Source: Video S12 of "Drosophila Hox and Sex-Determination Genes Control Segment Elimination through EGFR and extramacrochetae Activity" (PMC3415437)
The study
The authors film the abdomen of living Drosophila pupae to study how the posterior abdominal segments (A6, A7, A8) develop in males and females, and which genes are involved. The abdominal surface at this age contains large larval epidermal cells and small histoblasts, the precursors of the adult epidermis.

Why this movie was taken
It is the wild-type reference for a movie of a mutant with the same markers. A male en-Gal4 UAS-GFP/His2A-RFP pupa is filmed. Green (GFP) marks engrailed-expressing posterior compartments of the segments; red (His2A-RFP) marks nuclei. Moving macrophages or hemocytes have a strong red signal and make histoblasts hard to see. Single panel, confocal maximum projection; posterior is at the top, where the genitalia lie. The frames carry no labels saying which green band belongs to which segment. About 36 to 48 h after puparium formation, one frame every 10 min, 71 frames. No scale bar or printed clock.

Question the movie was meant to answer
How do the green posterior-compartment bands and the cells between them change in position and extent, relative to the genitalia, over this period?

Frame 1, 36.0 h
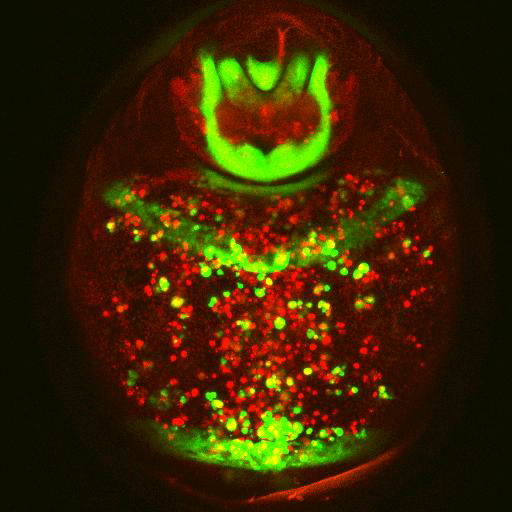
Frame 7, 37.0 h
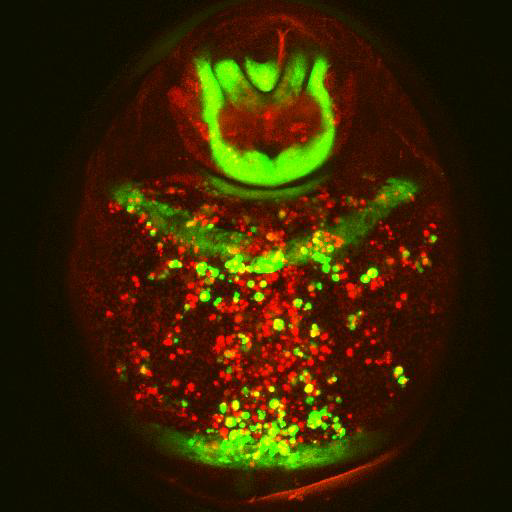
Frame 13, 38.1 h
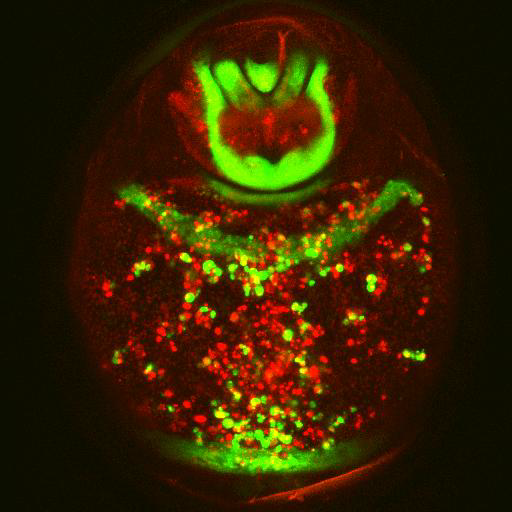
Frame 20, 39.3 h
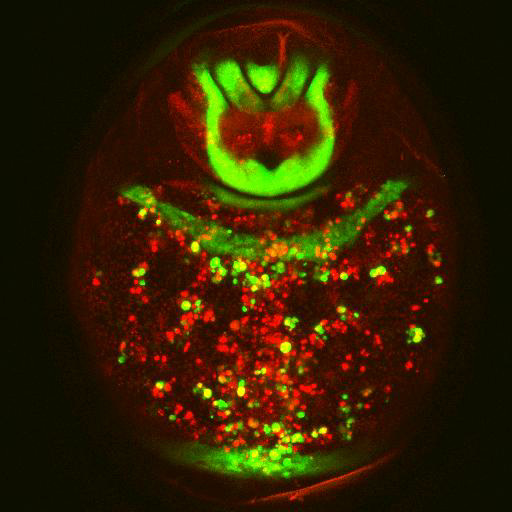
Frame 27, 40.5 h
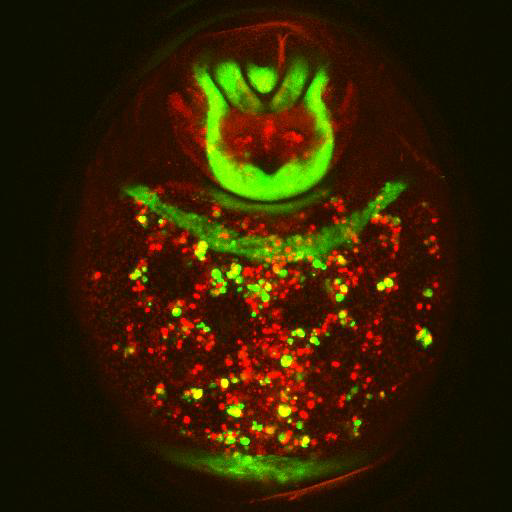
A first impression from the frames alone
The lost tissue carries no GFP band, so A7 may disappear anterior compartment first. Seen: the strip that shrinks contains no engrailed band of its own at any sampled time. The arc on its posterior side keeps a nearly constant spacing from the cup, moves with it, and only dims at the midline after about 47.3 h. Known: a segment normally ends in an engrailed-expressing posterior compartment. Inference: either posterior A7 was gone before 36 h and the arc is A8 or genital rim, as my notes favour, or the arc is the last of posterior A7. In the second case the two compartments are lost in sequence, anterior first, and the late dimming is the start of the posterior loss. The earlier notes do not consider this order of elimination.

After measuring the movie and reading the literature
The back of the vanishing segment goes first
In this male fly pupa the shrinking strip of segment A7 has no green posterior band because, as the paper's earlier movie of one pupa shows, that band had already broken up before 36 hours, and the paper itself labels the thin green arc beside the genitalia as segment A8.

Untested first: no movie traces the lineage of the arc, and none separates loss of posterior A7 cells from loss of their engrailed expression. The early sequence is seen in one pupa.

Male flies lose segment A7 in the pupa. The first reader saw that the vanishing strip contains no engrailed band and asked whether the thin arc beside the genitalia is the last of posterior A7, so that the anterior part goes first.

The basic description holds. In 10 of 10 sampled frames strip GFP is 24-38 grey levels, against 108-245 in the V-band; brighter pixels are scattered round bodies. The midline gap closes from 59 px until the arc and V-band are barely separable near frame 67. The arc stays 7-9 px from the cup at the midline. The dimming is weak: the midline arc goes from about 109 to 138 to 105. The left side does end lower than it began, but the bottom band fades far more in the same recording.

The interpretation fails the reader's own test. Video S2 (about 25-34 h) begins with the arc, a bright V-band of large cells and a more anterior band all present. The V-band falls from 9,565 px to 1,060 by frame 33 and 357 by frame 41, a result that holds at three thresholds, and breaks into round bodies. The arc is found in 15 of 15 sampled frames. Figure 2A labels the lost band A7p, and Figure 4I, made from the movie under study, labels the arc cells A8p. In the one emc mutant filmed, where A7 is kept, the arc persists and brightens while the gap narrows only from 59 to 44 px. So the arc does not follow A7 loss.

Some results limit this. In wild-type S3 the arc cannot be resolved from A6p at the midline from about frame 55, although its left part is visible at frame 76. Small A7p histoblasts could remain unseen with engrailed off; the paper mentions compartment transformation here, and Figure S2 shows A7 histoblasts at 32-38 h without a compartment marker. In the one Fab7-1 pupa, lateral posterior rows persist while the field ahead narrows, so posterior-first order may not be general.

The nearest known work is the source paper. Its panels already answer the question; I found no explicit statement of the order in the passages read. Male A8 as a reduced genital-disc primordium fits an arc that moves with the genitalia. What remains new is slight: counts for one pupa.

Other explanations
(a) Arc is the last of posterior A7, anterior goes first (the finding): about 3%. For: it is the next green structure behind the strip, and a segment normally ends in en. Against: arc and A7p band coexist in S2; authors call it A8p; it persists when A7 is kept.
(b) Arc is genital-disc rim rather than abdominal A8: about 30%, overlapping the best explanation. For: constant midline spacing from the cup; male A8 is a reduced primordium within the genital disc. Either way the finding fails.
(c) A7p histoblasts survive in the strip with en switched off: about 25%, compatible with band loss. For: reference 15 as summarised in the source paper describes compartmental transformation between A7p and A6a, and A7a and A7p nests fuse. Fig S2A shows A7 histoblasts still present at 32-38 h but not their compartment. Against: the large-cell band visibly fragments, but that says little about small cells.
(d) Late dimming starts arc loss: about 5%. For: 138 to 105, and lower than start on the left. Against: midline ends near its starting level; bottom band fades far more.
(e) Display or bleaching hides a strip band: about 2%. Arc and A6p stay detectable in the same frames.

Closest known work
PMC3415437 (source; opened) is nearest: same movie. Same: A7 lost between A6p and genitalia; its panels show the A7p band gone early and name the arc A8p. Differs: the finding proposes the reverse order. Left as new: only explicit wording and pixel counts for posterior-first loss in one pupa.
PMC10937369 (opened, passages): the male genital disc includes a reduced A8 primordium forming a tiny tergite; fits an A8 arc on the genitalia, but does not study A7.
PMC10504328 (opened, passages): en is also in anterior A8 around the embryonic spiracle; a caution that en in A8 need not be strictly posterior.
Not opened: reference 15 of the source; searches did not find it, so I rely on the source paper's summary.

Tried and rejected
Bleaching as cause of A7p loss in S2: rejected, since A6p area does not fall in parallel over frames 1-45. Single-threshold artefact: rejected, the fall holds at 100, 150 and 200. Main-movie dimming as arc loss: not supported. S8: green marks A7, not compartments, so it cannot give an order. A dim lateral extension of the S2 V-band shrinks from 3,055 to 1,093 px by frame 33, but the box also holds other cells and wobbles afterwards, so I do not call it histoblast loss. The wider S2 box count rises late because A6p enters it, so it was dropped. Blank last frames of S2 and S3 not used. Last main frame (arc peak 224; one spacing of 22 px) is arc and V-band merging. Checks failed on script errors and were redone.

